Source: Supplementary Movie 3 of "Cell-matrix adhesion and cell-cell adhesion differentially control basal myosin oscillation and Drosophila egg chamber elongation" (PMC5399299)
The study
The authors film the follicle cells, the single-layered epithelium around the germline cysts of the Drosophila egg chamber, in dissected, cultured and slightly compressed egg chambers. They alter cell–matrix or cell–cell adhesion and examine Rho1, its kinase ROCK, non-muscle myosin II (MyoII) and F-actin on the basal side of the cells, during stages 9 to 10.

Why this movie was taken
It is one of a set comparing a wild-type cell with cells whose adhesion is altered. Here a representative follicle cell expresses RNAi against Talin, a cell–matrix adhesion protein. ROCK-GFP is green and MyoII-mCherry (tagged regulatory light chain) is red. Three panels from left to right: merge, ROCK alone, MyoII alone (both in grey). Confocal, at a basal plane about 1 µm beneath the basal surface. One frame every 30 s; the printed clock runs from 0' to 15'. Scale bar 5 µm.

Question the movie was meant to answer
How do the level, location and timing of basal ROCK and MyoII signals behave in a follicle cell with Talin knocked down?

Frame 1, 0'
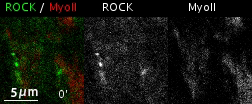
The follicle cells form a monolayer whose basal surface grips the basement membrane around the germline. There, integrins connect through Talin to parallel, stress-fibre-like actin bundles. In normal cells at stages 9 to 10, MyoII on these bundles rises and falls with a period near 6.6 min (PMC4759631), helping the egg chamber elongate. ROCK, which promotes phosphorylation of the myosin light chain, first gathers at basal junctions, where Rho1 is active, then spreads to the medial cortex about 1 min before MyoII (PMC5865161). Talin knockdown should weaken the link between matrix and bundles, so the movie tests whether ROCK and MyoII can still be recruited, positioned and cycled basally.

At 0', the cell holds little organised myosin across its middle: MyoII is faint and patchy there, with a weak oblique streak along one side. The stronger MyoII band on the other side, and the patch above it, probably belong to neighbouring cells, although no membrane marker confirms the borders. ROCK is concentrated in a short row of bright puncta that follows the weak streak, and in a smaller cluster about 7 µm away, at the tip of the stronger band; only diffuse signal lies between them. These foci probably sit at cell–cell contacts, so ROCK is at the likely starting place of a pulse without much MyoII beside the row. One frame cannot separate a lasting loss of medial myosin from the low phase of a pulse.

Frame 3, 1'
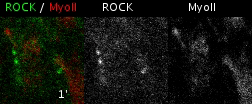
The knocked-down cell can still gather MyoII basally: over this minute, faint medial myosin thickens into a diffuse patch in one half of the cell, while the oblique streak toward the other end breaks up and dims. This weakens the idea of a lasting loss of medial MyoII, though the patch has no clear fibre-like alignment. Local assembly on residual actin, with disassembly elsewhere, is a likely cause; myosin drifting with loosely anchored actin, or a small focus change, could look similar.

ROCK does not gather with it. The two brightest ROCK foci persist along the edge and the opposite cluster stays in place, while the tail of the row becomes dimmer and more diffuse. Junction-like sites therefore seem to retain ROCK longer than the medial cortex, where weak or earlier ROCK activity could still have promoted myosin assembly. The narrow MyoII streak beyond the ROCK row also brightens at its far end, possibly at a cell contact. One rise does not establish a pulse.

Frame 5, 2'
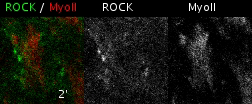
The Talin-depleted cell is now building a substantial basal MyoII network. Medial myosin strengthens steadily over this minute, and the patch that occupied one half of the cell lengthens into a band reaching the other end, densest where it began. Its outline and a faint trailing strand now suggest some alignment along residual actin bundles, so reduced Talin has not abolished medial assembly. The presumed neighbour's MyoII band dims meanwhile, which argues against a field-wide brightness or focus change and fits cells cycling out of phase.

ROCK still shows no matching medial rise: its brightest foci stay along the edge, while the opposite cluster weakens and spreads. Low-level medial ROCK hidden in the noise, or reduced myosin phosphatase activity, could sustain assembly. The edge foci and opposite cluster shift slightly in the same direction, so the cell shows no clear narrowing; the myosin gain is not yet evidence of effective contraction.

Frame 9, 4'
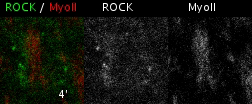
The Talin-depleted cell passes the crest of its medial MyoII rise and begins to lose it. The network is broadest and densest around 2.5', then thins and dims into a narrower band, forked at one end, by 4'. Myosin is probably leaving the flanks faster than the core, although bundling of weakly anchored actin could also narrow the band. The ROCK foci on opposite sides move slightly apart, from about 7.8 to 8.4 µm, so the band's narrowing does not reflect narrowing of the whole cell.

ROCK still does not invade the medial band. The bright pair at the edge weakens and separates, while ROCK gathers further along the same edge, beside the MyoII band, first diffusely and then as small foci. Junction-like ROCK is therefore being redistributed along the edge. The MyoII patch near this row leaves its place by 3'. In the same frame a small MyoII spot appears on the opposite side together with a rise in local ROCK, and it is still there, dimmer, at 4'. This suggests ROCK and myosin gathering together at a contact, with no resolvable lag. A complete medial pulse is not yet shown.

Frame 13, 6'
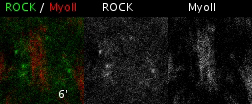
The Talin-depleted cell does not finish switching off its medial myosin. The loss stops at about 4.5', after a fall of only about a quarter from the crest; the MyoII band then widens and has regained most of that signal by 5.5', mostly in its forked half. By 6' this half shows two roughly parallel strands. Myosin is probably reloading onto residual actin bundles before the first assembly is cleared, though splaying of poorly anchored bundles could add to the widening.

ROCK stays mostly in foci along the two opposite edges, with no clear medial patch, and another small focus sharpens beside the upper end of the band at 5.5'. Near these foci MyoII flickers. On the far side the spot present since 3' rebrightens at 4.5' beside a ROCK focus and dwindles over the next minute, while a new, brighter spot above it is largely gone by 5'. Another overlaps the ROCK row at 5' and has weakened by 5.5'. Contact myosin can therefore vanish within a minute or linger at one site for 2–3 min. Edge ROCK may support it, but ROCK does not clearly lead: at the far-side site it peaks with or just after MyoII. The edge foci keep a spacing of about 8.4 µm, so renewed myosin produces no evident narrowing of the cell.

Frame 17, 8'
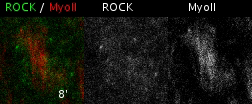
The Talin-depleted cell now adds myosin from its edge to the medial network. A MyoII spot appears just beyond the upper edge ROCK focus at 7', grows into a patch by 7.5' and joins the medial band by 8', leaving the band oblique and denser at its core. A ROCK haze, hardly above background at 6', strengthens around this site at 6.5–7' and is strongest at 7', one frame before MyoII peaks at 7.5'. Local ROCK activity therefore probably promotes this assembly. In wild-type cells ROCK likewise moves inward from the junction ahead of MyoII (PMC5865161), but here the haze stays local. Inward flow or fresh assembly between edge and band could both explain the merger.

ROCK then loses its edge bias. The lower edge cluster, where a small MyoII spot has come and gone since 5', disperses by 8', while weak, diffuse ROCK appears mid-cell and along a new MyoII arm reaching toward the opposite edge. This medial ROCK is close to noise. The tracked foci on opposite sides move apart, from about 8.4 to 9 µm, so stronger myosin brings no evident narrowing; a focus sliding along a slanted contact could also add to this.

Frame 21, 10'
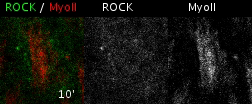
The Talin-depleted cell reaches a second, broader crest of medial myosin at about 8.5–9', roughly half again as bright as the first, then sheds it unevenly. The MyoII arm fills in within 30 s, ending beside a ROCK focus at the opposite edge, while the upper edge patch that joined the band at 8' is already mostly gone. Weak diffuse ROCK lay along this arm at 8', when its myosin was already rising, so brief local activation is possible, though the signal is close to noise.

From 9.5' the arm fades, but the core keeps its myosin in a straighter band with small bright clusters. Selective loss from the arm, where actin is perhaps less bundled, is likely; some myosin may also have coalesced inward. The crests are about 6 min apart, close to the normal period, but the cell does not clear its myosin between them. ROCK falls back to a persistent focus at the original edge and weak neighbours, and a separate MyoII spot appears toward the opposite edge at 10'. The lower opposite focus is lost after 8.5', but a fainter one beside the upper end of the band, traceable since about 4', stays about 5.1–5.5 µm from the persistent focus. As far as these two mark the cell's sides, it does not narrow.

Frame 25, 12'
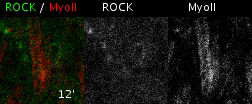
The Talin-depleted cell fires a brief, local ROCK–myosin pulse near the edge opposite the persistent ROCK focus. A diffuse ROCK patch appears there at 10.5', peaks at 11' and has lost most of its excess by 11.5'. MyoII gathers on its inner flank, mostly between 10.5' and 11', stays bright at 11.5' and disperses by 12'. MyoII thus rises with, or at most one frame after, the ROCK peak and remains after it, which fits ROCK promoting local myosin assembly; a small MyoII spot had already flashed nearby at 10'. The pulse stays off the medial band and does not merge with it.

Medial myosin meanwhile redistributes along the band. It dips until 11', mainly in the upper half, then the lower half regains signal by 12' and becomes the brightest part. The band reaches further at its upper end as straight, roughly parallel strands, with no ROCK patch over it. Exchange on residual actin bundles probably explains this, since myosin is both kept and renewed there. Along the original edge ROCK regains a short row of foci, and by 12' a brighter focus with adjacent MyoII appears beyond it, perhaps at another contact. The weak opposite focus stays about 5.1–5.4 µm from the persistent one, so there is no clear narrowing.

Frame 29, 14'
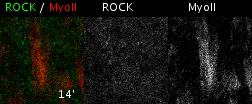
The Talin-depleted cell, or a neighbour meeting it, fires another local ROCK–myosin pulse, away from the medial band. Diffuse ROCK, faint at 12.5', is clearest at 13' between the band's lower end and the next MyoII-rich region, then fades by 13.5'. MyoII gathers there from 12.5', peaks as a broad patch at 13.5' and starts thinning by 14'. The focus beyond the edge row repeats this order: ROCK dims after 12', while its MyoII spot grows through 12.5', is brightest at 13' and has largely dispersed by 13.5'. Both sequences support brief ROCK activity promoting myosin assembly that peaks 0.5–1 min later, similar to the lag of nearly 1 min reported for normal cells (PMC5865161).

The medial band holds its myosin instead, with its lower core slightly denser around 13' and no ROCK patch over it, probably through retention on residual actin. The paired edge foci, clear at 13', are much weaker by 14'; dispersal is likely, though bleaching may contribute. They lie about 5 µm apart throughout, so there is still no convincing narrowing.

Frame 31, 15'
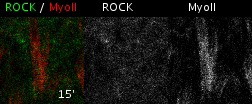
The Talin-depleted cell ends the movie still holding its medial myosin, while the smaller ROCK–myosin pulse beside it finishes. The MyoII patch off the band's lower end collapses between 14' and 14.5', leaving a thin oblique streak by 15', perhaps residual myosin on an actin bundle. ROCK had left about a minute earlier, so myosin probably disassembles there once its activating input falls. The medial band loses some of its dense lower core but stays bright along its length, and a side strand separates more clearly at its upper end. Myosin is probably redistributing along, or exchanging on, residual bundles.

ROCK regathers at the upper edge focus by 15', with a surrounding haze, so bleaching alone cannot explain its dimming at 14'. This focus and the weak opposite one stay about 5 µm apart, again without evident narrowing. Basal myosin therefore remains dynamic despite Talin knockdown, but its medial and local pools behave differently: several local patches rise with or shortly after ROCK, whereas medial myosin fluctuates without full clearance or a clear ROCK patch. The study's wild-type cell differs: there a large patch of ROCK fills the medial region about 1 min before the MyoII crest, and MyoII then falls by more than half. With one cell of each, this suggests, but does not prove, that ROCK without Talin reaches the medial cortex poorly.

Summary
Follicle cells grip the basement membrane through integrin and Talin, which anchor basal actin bundles. Rho1-activated ROCK promotes myosin light-chain phosphorylation, and MyoII tensions these bundles. In normal cells ROCK gathers at basal junctions, spreads to the medial cortex and leads MyoII by nearly 1 min (PMC5865161). In this Talin-depleted cell, medial MyoII starts faint and patchy (0'), builds into a band by 2', crests near 2.5' and falls by only about a quarter. It reloads from about 5', receives a patch of myosin from the cell edge at 7–8' and reaches a broader, brighter crest at 8.5–9'. It falls by about a quarter again until 11', then holds to 15' as straighter strands, brightest in the lower half, probably on residual actin bundles.

ROCK behaves differently. It begins as bright foci on two opposite edges, probably cell contacts, which shift, fade and partly return. Medial ROCK is at most a weak haze near 8'. Away from the band, short local ROCK patches accompany MyoII patches, and MyoII usually peaks up to 1 min later. Opposite foci that can be followed drift apart (about 7.4 to 9 µm by 8') or stay about 5 µm apart, so they give no evidence that the cell narrows.

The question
The movie answers this largely, for one cell, when set beside the study's wild-type cell.
- Level: medial MyoII is low at 0' but substantial at 2', 8', 12' and 15', so Talin knockdown does not abolish recruitment. ROCK is weak outside its foci. Absolute levels cannot be compared between movies, because their display scaling is unknown.
- Location: ROCK is mainly in edge foci (0', 2'), while MyoII is mainly medial. In the wild-type cell ROCK repeatedly forms a large medial patch, up to about 29 µm² by the same threshold that finds less than 3 µm² here. A β-integrin knockdown cell, filmed likewise, also shows no medial ROCK patch.
- Timing: medial MyoII crests about 6 min apart, near the normal 6.6 min (PMC4759631), but two crests do not establish a period. Each fall is about a quarter, against more than half in the wild-type cell. ROCK peaks before MyoII in small local events (7' then 7.5'; 12' then 13'; 13' then 13.5'). At 11–11.5' the lag is at most one frame, and the far-side spot at 3–5.5' shows no ROCK lead.

This is one cell with unmarked borders, and knockdown may be incomplete.

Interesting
1. ROCK stays at edges with little lasting MyoII beside it (0', 2') and never visibly fills the medial region. Since ROCK normally spreads from junctional Rho1 to the medial cortex (PMC5865161), Talin-based adhesion may help it leave the junction or be held medially. I am confident of the mismatch but not of its cause. Imaging ROCK with E-cadherin and a Rho1 activity sensor, with ROCK photobleaching, would test this.

2. Medial MyoII outlasts any visible ROCK, whereas patches off the band collapse within about a minute or two (12', 14–15'). Bundled actin may retain myosin, or myosin phosphatase, which normally follows MyoII to the medial pool and shuts it off (PMC5865161), may be recruited poorly. Confidence is moderate, since weak ROCK could be hidden in noise. Phosphatase and F-actin imaging, and acute ROCK inhibition, would separate these.

3. The MyoII band goes from broad and oblique (8') to straight strands (12–15') while opposite ROCK foci do not converge. Weak anchorage may prevent force transmission, yet integrin-mutant follicle cells still constrict basally when their myosin rises (PMC7263567), so a link to the membrane can survive loss of adhesion. Confidence is low, because actin and membranes are unlabelled and foci may slide along contacts. Imaging both, plus laser cuts across bundles in control and knockdown cells, would test it.

